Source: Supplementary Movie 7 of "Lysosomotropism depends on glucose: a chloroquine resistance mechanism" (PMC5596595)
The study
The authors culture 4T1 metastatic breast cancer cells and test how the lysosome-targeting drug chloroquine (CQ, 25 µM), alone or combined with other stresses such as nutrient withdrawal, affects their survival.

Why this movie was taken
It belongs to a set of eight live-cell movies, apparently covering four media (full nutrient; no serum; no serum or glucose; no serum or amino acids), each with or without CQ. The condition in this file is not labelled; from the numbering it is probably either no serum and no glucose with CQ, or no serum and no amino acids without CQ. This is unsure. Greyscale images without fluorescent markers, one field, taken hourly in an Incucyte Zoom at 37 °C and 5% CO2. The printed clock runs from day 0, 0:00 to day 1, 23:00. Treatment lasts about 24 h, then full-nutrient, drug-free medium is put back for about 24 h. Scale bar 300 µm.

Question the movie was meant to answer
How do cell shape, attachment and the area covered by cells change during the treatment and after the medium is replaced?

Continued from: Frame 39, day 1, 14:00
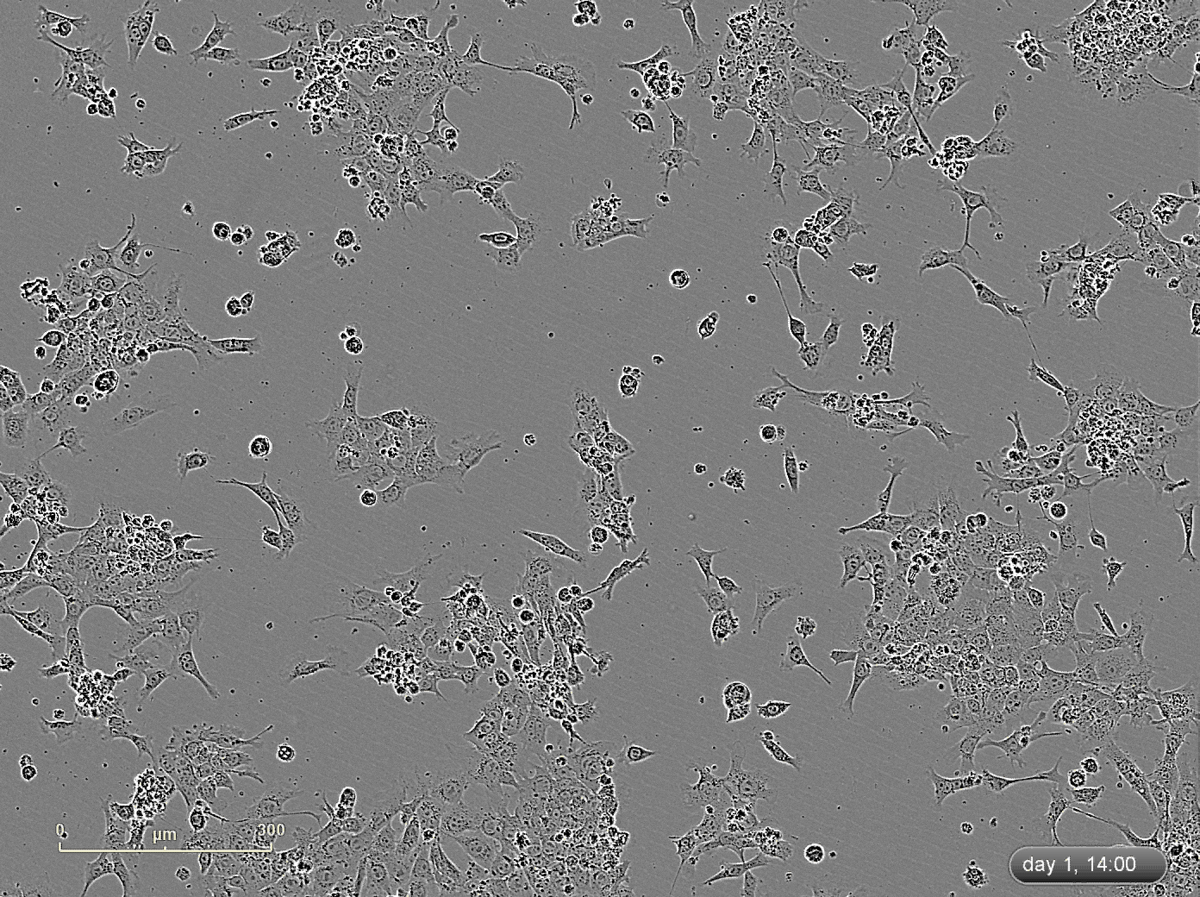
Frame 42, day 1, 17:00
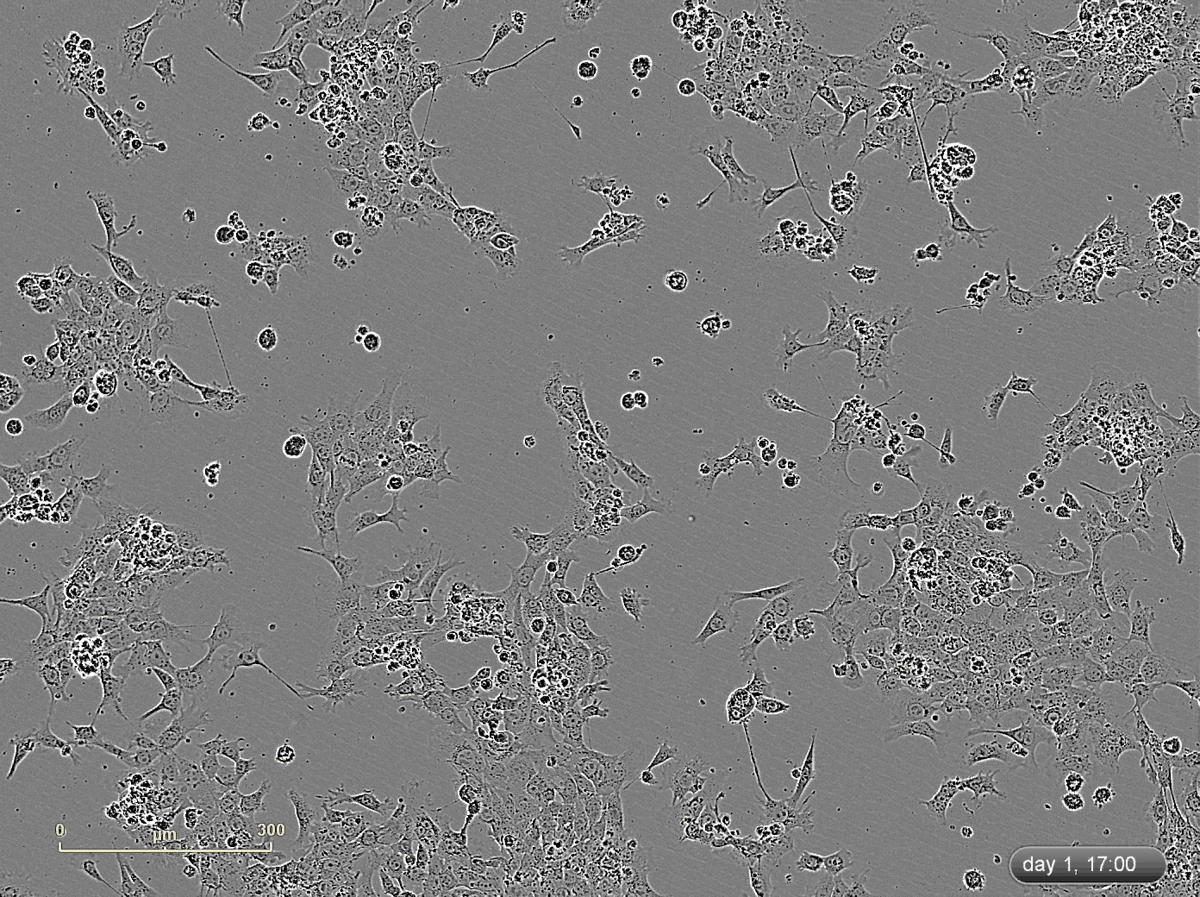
Most survivors keep gaining adhesive area, but single crawlers and small groups can still collapse about 17 h after refeeding. Below the upper group, a compact cluster receives neighbouring cells by 15:00 and flattens into a pointed-edged island by 17:00. The largest right-hand colony opens a gap by 15:00 and closes it within about an hour, so its cells can remake junctions after traction tears them. Elongated cells stretch between the left-hand colony's lower edge and the lower central island, and the central strip grows down to meet that island, bringing separate sheets together.

The fine thread to the granular mound breaks by 15:00. Its cells crawl as spindles at 16:00, but an hour later knobbly, rounded bodies lie there, probably the same cells blebbing. The far upper-left island also becomes beaded and round, while the upper-left colony's broad outlying cell is replaced by loose spindles. Contraction or delayed damage from the stress could explain the collapses; without a death marker, neither is established.

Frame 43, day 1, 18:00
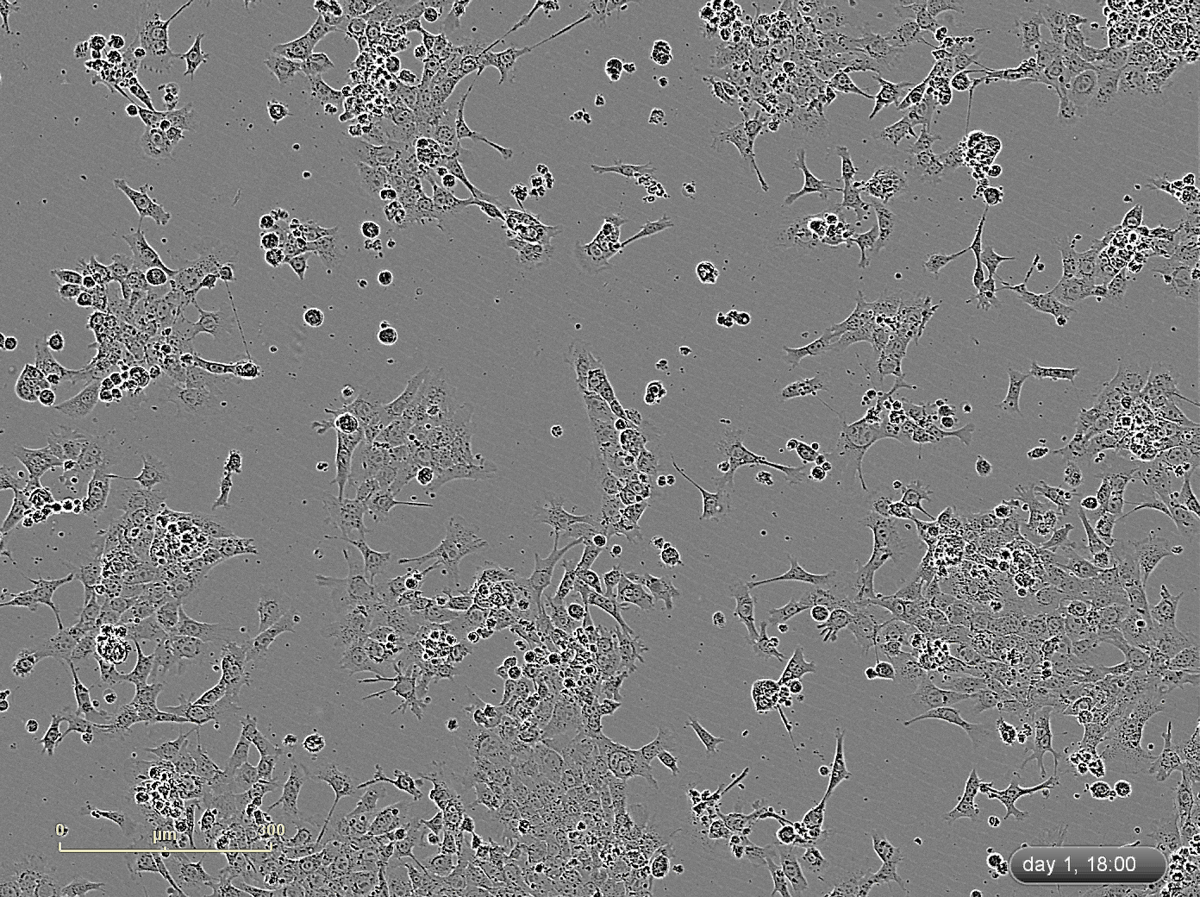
Survivors are still gaining adhesion 18 h after refeeding, and two of the collapses I reported an hour ago now look at least partly reversible. Spindle and spiky cells occupy the area above the granular mound where knobbly bodies lay, so these may have respread, though neighbours could have crawled in. The beaded far upper-left island also regains flat cells, which favours transient contraction over committed death there.

Below the upper group, a compact ball flattens into a granular patch, and spread cells flank the knobbly cluster beside it. The island beneath incorporates its outlying cell and extends down toward the next cluster, whose flat cells reach sideways among round bodies. The left-of-centre island fans out into a broad, thin sheet. Restored actin protrusion and new integrin adhesions would explain all this without division.

Traction still severs links: the bridge from the left-hand colony to the lower central island is gone, and two spindles lose their thread to the mound. Dense cores and round singles persist.

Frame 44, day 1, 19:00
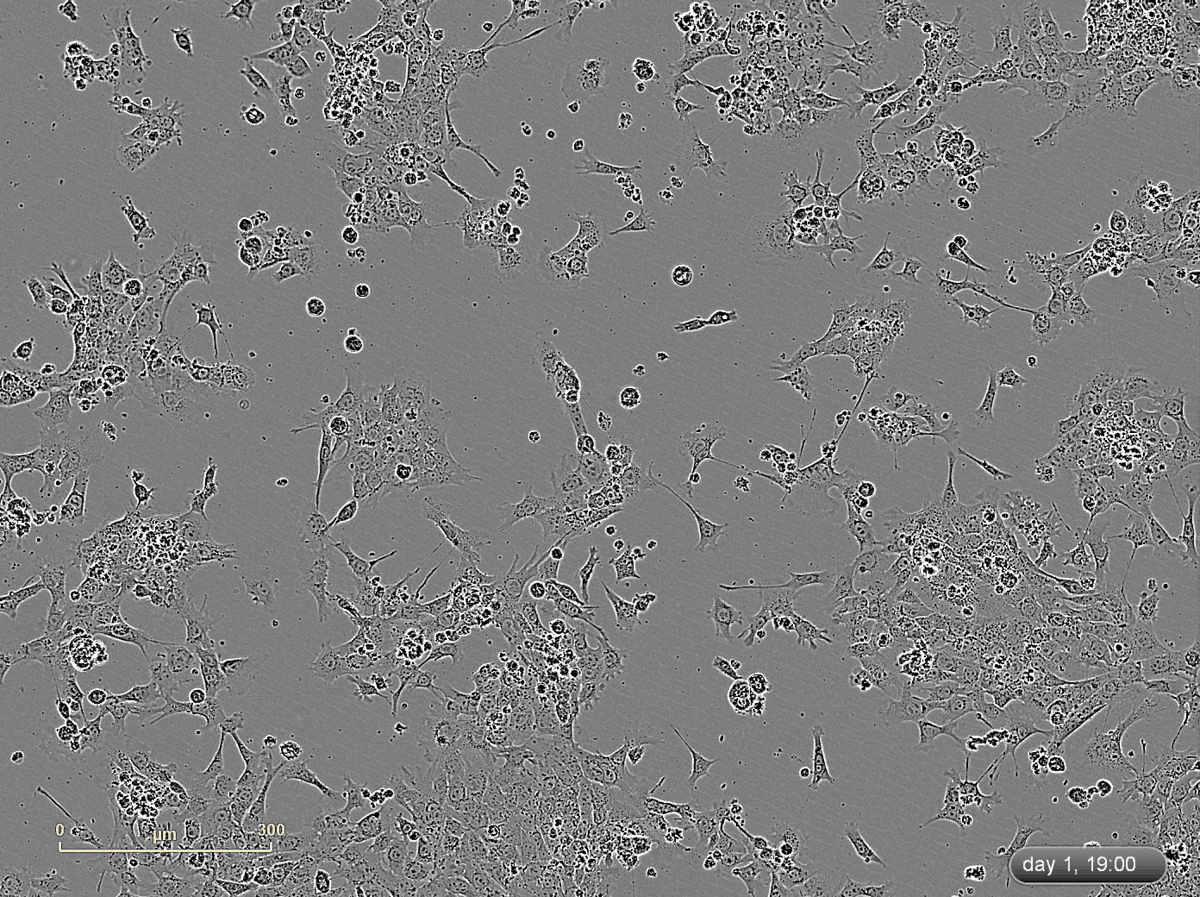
Survivors continue to trade compactness for adhesive area, and traction still decides which links last. The compact ball at the upper group's lower edge opens into flat cells around a smaller bright core. Its thread to the spindles below is lost, yet one spindle now reaches the right-hand neighbouring island through a long process. Below the upper group, a broad flat cell leaves the knobbly cluster and spreads between the largest right-hand colony and the small groups beside it, tied by a fine strand to the island above. The cluster stays behind as a dense granular patch.

A round single above that colony is replaced by a spindle and a pointed cell; if one is the same cell, even persistent singles can respread. The granular mound's rim also shows more flat, nucleated cells.

Failure continues locally: a spiky cell beside a vesiculated ball, left of the colony's lower part, is replaced by rounded bodies, and the far upper-left island is drawn out into two halves joined by a thin waist. Neither establishes death.

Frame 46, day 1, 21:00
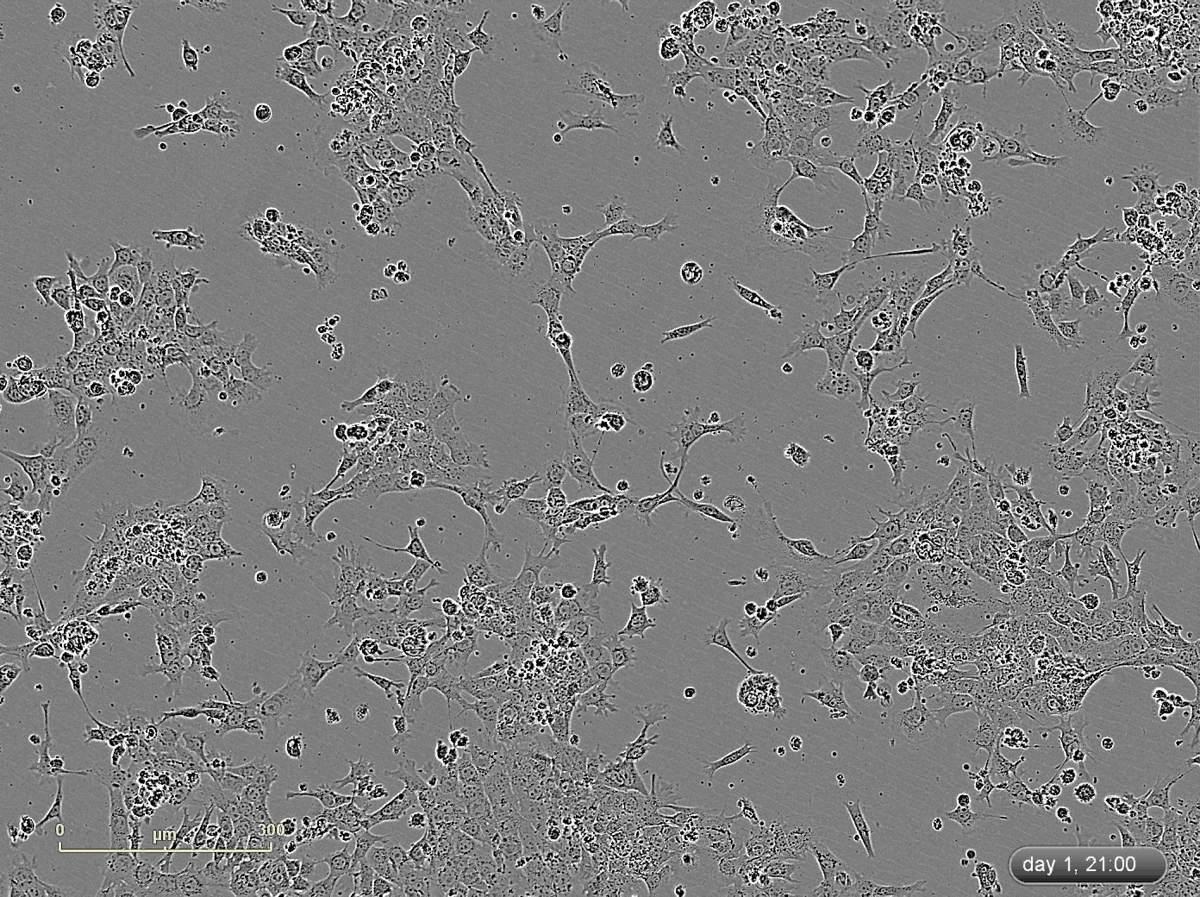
Survivors are using protrusion and junctional tension to connect separate groups, and compaction still proves reversible in places. The central strip stretches upward and by 21:00 joins the star-shaped group above it through a narrow neck. The left-of-centre island now reaches the strip and the lower central island; its lower edge has become a smooth concave arch, possibly an actomyosin cable pulling between adhesions, while bright bodies gather on its upper left.

Spindles join the island below the upper group to cells above and to the right by 20:00. The broad flat cell beneath loses its strand by 21:00 and becomes a tailed spindle at the largest right-hand colony, apparently hauling itself in. The knobbly patch on the upper group's underside keeps a bright core but gains a wide, thin fan.

The far upper-left island parts into two by 20:00. Its lower half is compact then but elongates within an hour at unchanged area, which fits transient contraction better than death; the upper half stays compact. The vesiculated ball left of the right-hand colony stays round, and division remains unresolved.

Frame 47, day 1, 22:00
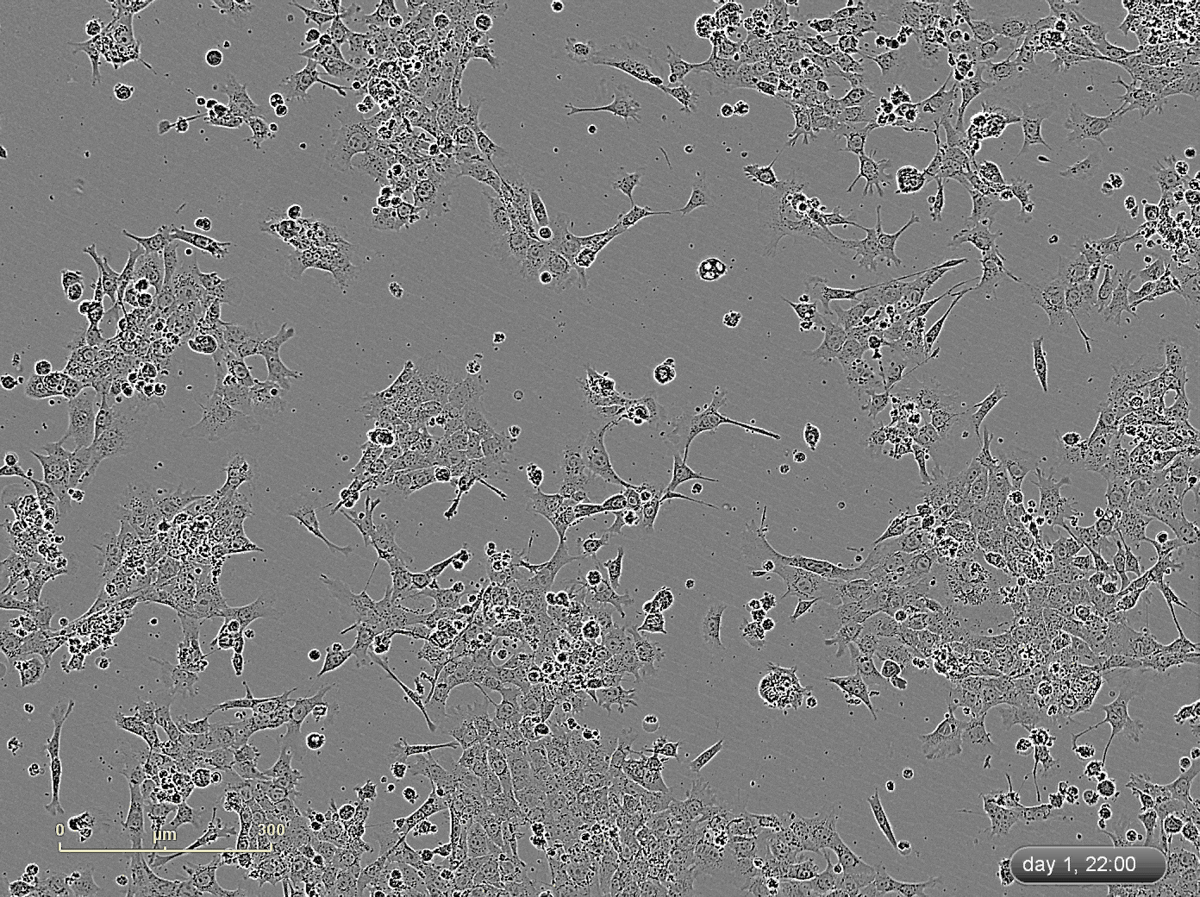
Traction is undoing the bridges I described an hour ago, while most of the cells they joined stay spread. The left-of-centre island loses both legs of its smooth arch. Short beaded processes now hang from its underside, as expected when a tensioned edge gives way and late-releasing adhesions leave retraction fibres, so if an actomyosin cable was there it was brief. The island's interior nevertheless shows flatter, nucleated cells and fewer bright bodies.

The neck from the central strip to the star-shaped group also fails; the strip recoils into a granular, knobbly end, while the group above remains flat. The link between the lower-left strip and the lower central island parts too.

Adhesion still grows elsewhere: an upper-central cluster now stretches as long flat cells to the upper group, and the fanned patch below contacts a star-shaped neighbour. The vesiculated ball loses its tether but stays round. Two free spindles below the upper group have gone, having joined neighbours, rounded up or detached; hourly sampling cannot say which.

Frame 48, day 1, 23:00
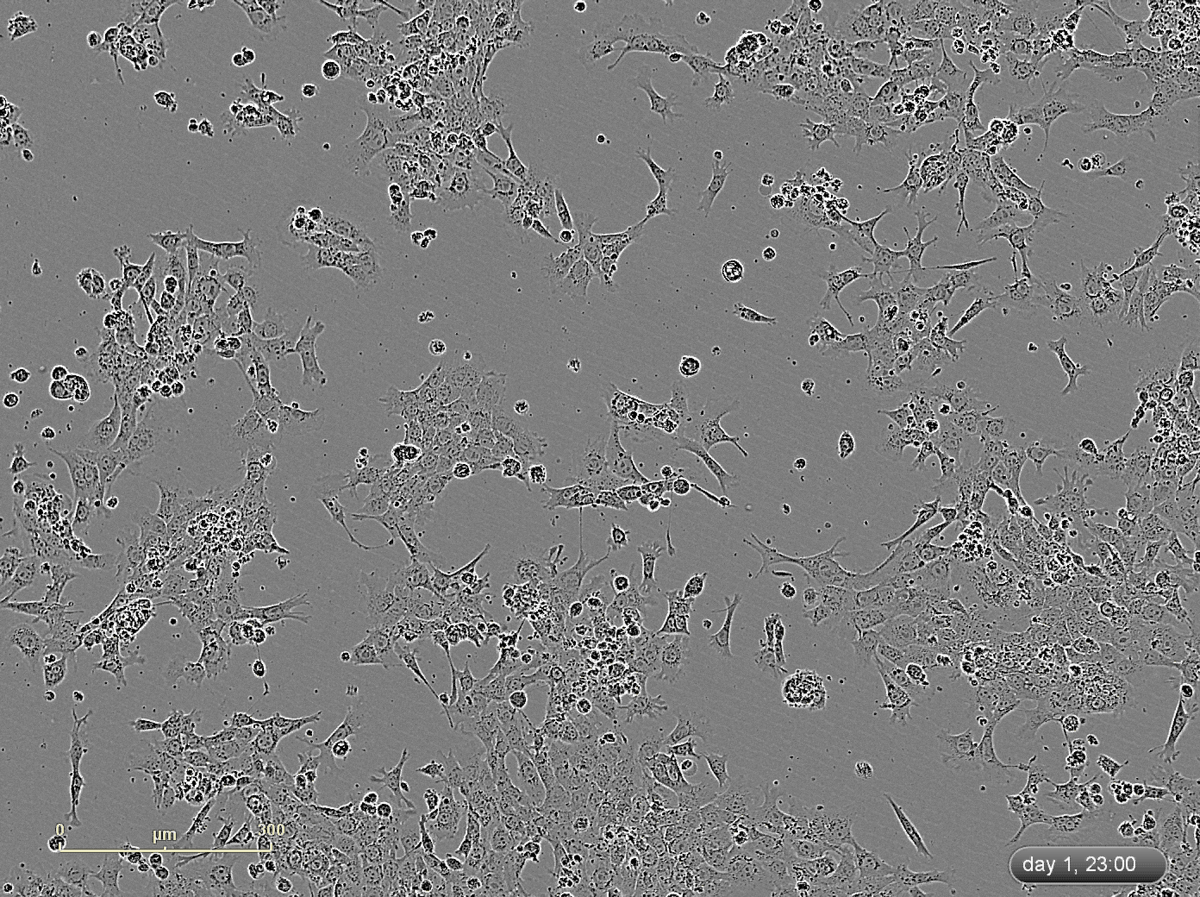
About twenty-three hours after refeeding, survivors still adhere, crawl and rebuild junctions. The left-of-centre island loses the beaded processes on its underside, gains flat cells at its lower left and nears the lower central island. A free spindle now reaches its lower cells with a long curved tail. Star-shaped cells below the upper group join the island beneath.

Traction and contraction still oppose this. The central strip's broad link to the lower central island is drawn into a fine thread, and the outer cell of the upper-left colony's bridge becomes a free spindle. The fanned patch under the upper group loses its thin margin and gathers into round bodies, while a rounded cluster parts from the left-hand colony.

Attachment was therefore not abolished: many cells kept or regained spread shape, and cell cover has risen from about 30% just after the medium change to 55% of the field, though it has levelled off over the last two hours. That is well beyond the treatment peak of about 38%, so regaining lost spread cannot be the whole explanation; flatter cells, net arrival from outside the field and proliferation could each add to it, and these frames do not separate them. Dense cores and some round singles persist, perhaps dead or irreversibly damaged cells. The medium used remains unidentified.

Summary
4T1 carcinoma cells hold their islands together by balancing actin protrusion and integrin adhesion against actomyosin contraction, with traction pulling on junctions between neighbours. During treatment the islands first kept spreading, linking and parting: cell cover rose from about 27% of the field to a peak of about 38% near day 0, 14:00, so their energy supply was still adequate. Contraction then gained. By 23:00 cover had fallen to about 33%, margins drew in, islands turned granular, and several small groups balled up while large islands held.

Between day 0, 23:00 and day 1, 0:00 this well and three parallel wells shifted together by about 45–50 µm, marking the medium change; weak links broke and cover dropped to about 30%. Within an hour or two colonies put out spikes and thin veils, consistent with restored growth-factor and nutrient signalling. By 8:00 compact groups were opening, flat cells bridged islands and cover passed its treatment peak; it reached about 55% by 21:00–23:00, in sheets around phase-bright cores. Traction kept breaking bridges and some groups collapsed late. Isolated round cells fell to about half during each spreading phase, so many spread, merged or left, though some remained. Lysosomal function and signalling were not imaged, so those links are inferred.

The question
Largely answered for this well. Treatment did not cause mass detachment, but area did change: a gain for about 14 h, then a partial loss as islands compacted. After refeeding, cells flattened and cover nearly doubled. Recovery was uneven, since dense cores persisted.

The companion fields give a scale. In Movies 1 and 3 cover climbed throughout, from about 30–33% to 76% and 59% at day 1, 0:00, and to 97% and 83% at the end. In Movie 5 it peaked at about 40% near 10:00, fell to 28% after the medium change and stayed near 30%, with mostly rounded, knobbly cells. This well is intermediate: growth stalls as in a stressed culture, but unlike Movie 5 it is rescued. Movies 6 and 8 are close-ups of Movies 5 and 7 over the first 24 h, so the set is probably four conditions, each shown twice, and the numbering does not identify this one.

The final area exceeds anything reached before, so respreading alone is not enough; proliferation probably contributes, but I could not confirm divisions. Without condition labels or a death marker, the difference between wells cannot be assigned to CQ or to a particular nutrient.

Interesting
1. Groups that compacted or looked knobbly often respread, for example the far upper-left island (day 1, 17:00–18:00; its lower half again at 20:00–21:00). This could be transient contraction, or recovery after starting apoptosis; in other work, washed cells recover even after blebbing and caspase activation (PMC6170572). Reversible shape change is fairly sure for groups, the mechanism unsure. Test: a caspase-3 reporter and annexin V with nuclear tracking, with and without ROCK inhibition.

2. Small groups collapsed by day 0, 23:00 while large islands held. Junctions or shared matrix may protect cells. Moderately sure, from few examples. Test: micropatterned islands of set sizes, with E-cadherin blockade or knockdown.

3. A vesiculated ball about 70–85 µm across, left of the largest right-hand colony's lower part, occupies nearly the same place from the first hours to the end, loosening into a knobbly cluster late in treatment. Its width, two to three times that of a round single, favours an aggregate, but a vacuolated giant cell or cells engulfed by others are possible; in MCF-7 cells, glucose removal induces such engulfment (entosis) and adding glucose back prevents it (PMC10907354). Very unsure, including whether it is one continuous structure; presence at time zero argues against a purely treatment-induced origin. Test: mix two fluorescently labelled populations, image confocally with membrane and lysosome markers, and compare media with and without CQ.

